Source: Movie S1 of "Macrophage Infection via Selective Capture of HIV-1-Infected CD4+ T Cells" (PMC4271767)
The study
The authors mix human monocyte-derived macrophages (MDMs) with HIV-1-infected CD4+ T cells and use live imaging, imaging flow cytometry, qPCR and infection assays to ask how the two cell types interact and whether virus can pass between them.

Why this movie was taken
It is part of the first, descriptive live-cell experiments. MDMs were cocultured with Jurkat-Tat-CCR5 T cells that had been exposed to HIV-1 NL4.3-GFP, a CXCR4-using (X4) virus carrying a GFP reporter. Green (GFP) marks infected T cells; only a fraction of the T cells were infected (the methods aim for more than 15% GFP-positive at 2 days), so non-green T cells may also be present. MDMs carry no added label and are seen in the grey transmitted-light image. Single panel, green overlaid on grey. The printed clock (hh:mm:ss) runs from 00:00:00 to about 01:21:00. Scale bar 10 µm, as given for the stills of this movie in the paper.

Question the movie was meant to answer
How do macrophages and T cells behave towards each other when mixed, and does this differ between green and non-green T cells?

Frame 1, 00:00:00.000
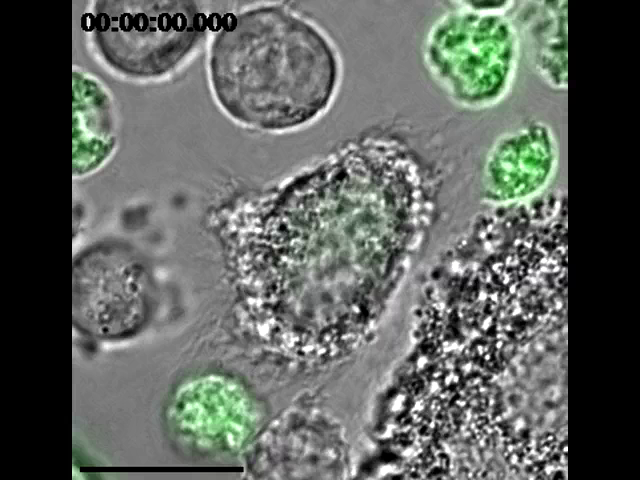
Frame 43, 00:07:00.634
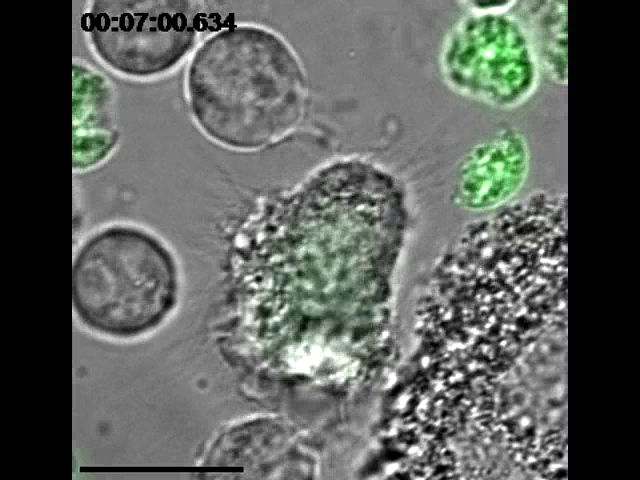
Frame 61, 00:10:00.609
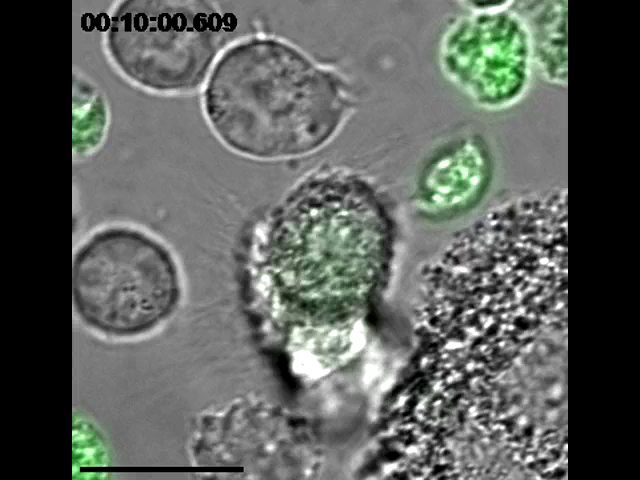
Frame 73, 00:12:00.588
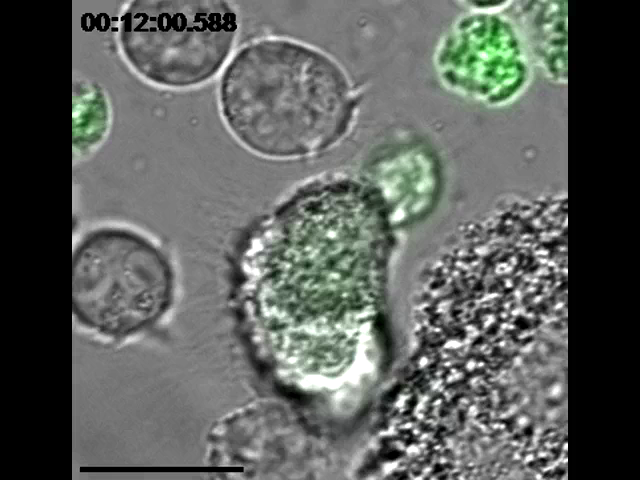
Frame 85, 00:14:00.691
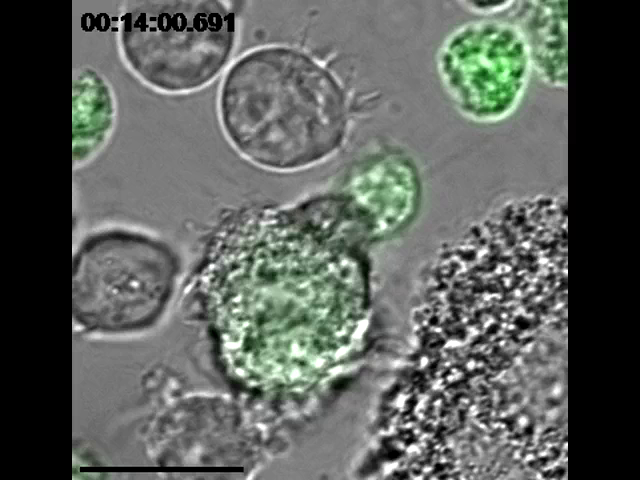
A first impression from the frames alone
Non-green T cells keep pushing out spikes and pull away, while captured infected cells make few protrusions. Frames: the upper and left non-green cells repeatedly grow and withdraw spikes, change shape and detach after contact; the left one retracts from broad contact leaving a thin bright link (about 16-20 min). The infected cells stay compact with few visible protrusions. Established: HIV-1 Nef can impair T-cell actin remodelling and motility. Inference: apparent selectivity may partly reflect whether a target can break free, as well as whether the macrophage recognises it. GFP glow may hide fine processes on infected cells.

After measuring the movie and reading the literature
Spikeless captured T cell looks dead or dying
Two uninfected-looking T cells beside a macrophage keep sprouting spikes while the one infected cell that could be followed for long makes none and has a frozen-looking interior, as a dead or dying cell would, so the movie cannot show that healthy cells avoid capture by struggling free.

A macrophage eats three HIV-infected (green) T cells while non-green T cells beside it are spared. The first reader saw that non-green cells keep making spikes and seem to break away, and suggested that part of the selectivity could be whether a target can struggle free. What decides uptake cannot be tested here: there is no death marker, no Nef-deleted virus, no immobilised healthy T cell and no measured living infected control.

The spike difference is real for the cells scored. In the GFP-free red channel, two non-green cells show spike-like signal over 24% and 22% of their free edge and infected cell 3 over 7%. The score is rough, flagging something in 31 of 38 cell-3 frames; by eye these are debris or halo, and no clear spike is seen in the panels of minutes 21-63. Cells 1 and 2 were not scored.

Cell 3 differs in more than spikes. Its interior, allowing for rotation, matches itself at 0.81 after one minute and 0.71 after twenty, while both non-green cells sit at about chance. Degrading its contrast leaves 0.78. The simplest reading is a dead or dying cell, which is inference. Cells 1 and 2 fit over a few minutes, but cell 2 has two low pairs and cell 1 is not small. In Movie S2 one of two infected targets is frozen at first, then falls to chance after a focus jump; the other changes outline. S3 could not be scored. So the claim holds well for one cell, partly for three more.

The pulling away is mixed. The left cell does not retract: the macrophage spreads onto it and withdraws, and the cell's edge moves towards the macrophage. The link lies where halos overlap. The upper cell, however, moves off by about 50 px after contact. That fits escape, yet frozen cell 3 shifts by a similar distance, so active movement is not shown. Cell 3 also stays close for tens of minutes before capture, so stillness alone is not enough.

Nef on living cells explains this less well: it is described as reducing ruffles but triggering filopodium-like protrusions.

The paper proposes T-cell death straight after this movie and shows, in primary T cells, that infected dying cells are taken up most, while infected healthy cells are also taken up. It does not discuss spikes or motility of targets, and its actin drug was given to macrophages only. What remains is a small caution: at least one of the three cells captured in Movie S1 looks dead or dying, so this movie alone cannot illustrate capture of healthy infected cells, nor escape by struggling.

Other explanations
1. Escape by struggling: about 12% as a main cause. For: non-green cells are spiky and uneaten; the upper cell moves about 50 px off after contact. Against: the left cell does not pull off (1 of 2); frozen cell 3 shifts by a similar distance and is spared for tens of minutes without spikes. Needs immobilised live T cells; cannot be run here.
2. Nef blocks actin in living infected cells: about 8%. For: lower motility of infected cells. Against: would not be expected to freeze organelles; a review says Nef prevents ruffles but triggers filopodium-like protrusions. Needs Nef-deleted virus; cannot be run here.
3. Syncytia: about 1%; cells 2 and 3 are smaller, not larger.
4. Optical artefact: about 4%. Red channel is GFP-free, contrast-matched test holds, but focus changes and mistracked upper-cell frames remain.

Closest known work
Nearest, opened: PMC4271767 (source). Same cells and selectivity, with uptake of infected and especially dying T cells; differs in not describing target behaviour. What is left as new is only the description that one captured cell in Movie S1 is spikeless and internally frozen.
PMC13170354 (opened, passages): Nef disrupts lamellipodia via WAVE2-ARP2/3 in primary CD4 T cells; no macrophage capture in passages read.
PMC4594015 (opened, passages): review; infection lowers T-cell viability and migration, Nef inhibits ruffles and triggers filopodium-like protrusions; no capture test.
PMC6220184 (opened, passages): commentary on clearance of living cells and repelling signals; no motility test found.
PMC12716991 and PMC4690882 (abstract openings only): target cortical tension and macrophage nibbling; HIV T-cell syncytia.

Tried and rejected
Automatic tracking lost the upper cell; replaced by hand-set key points, with some minutes still off and left out of the spike score but not all left out of the correlation; the better-tracked left cell gives the same value. Low contrast as the cause of low correlation rejected only in the direction tested, by degrading cell 3. GFP hiding spikes rejected. S3 not scorable. Not done: spike scores for cells 1 and 2, and rigidity of the uncaptured green cells at the frame edge. Searches found nothing direct on target motility limiting engulfment. My first draft said no contact was ended by the T cell moving off; a check contradicts that for the upper cell and I withdraw it.

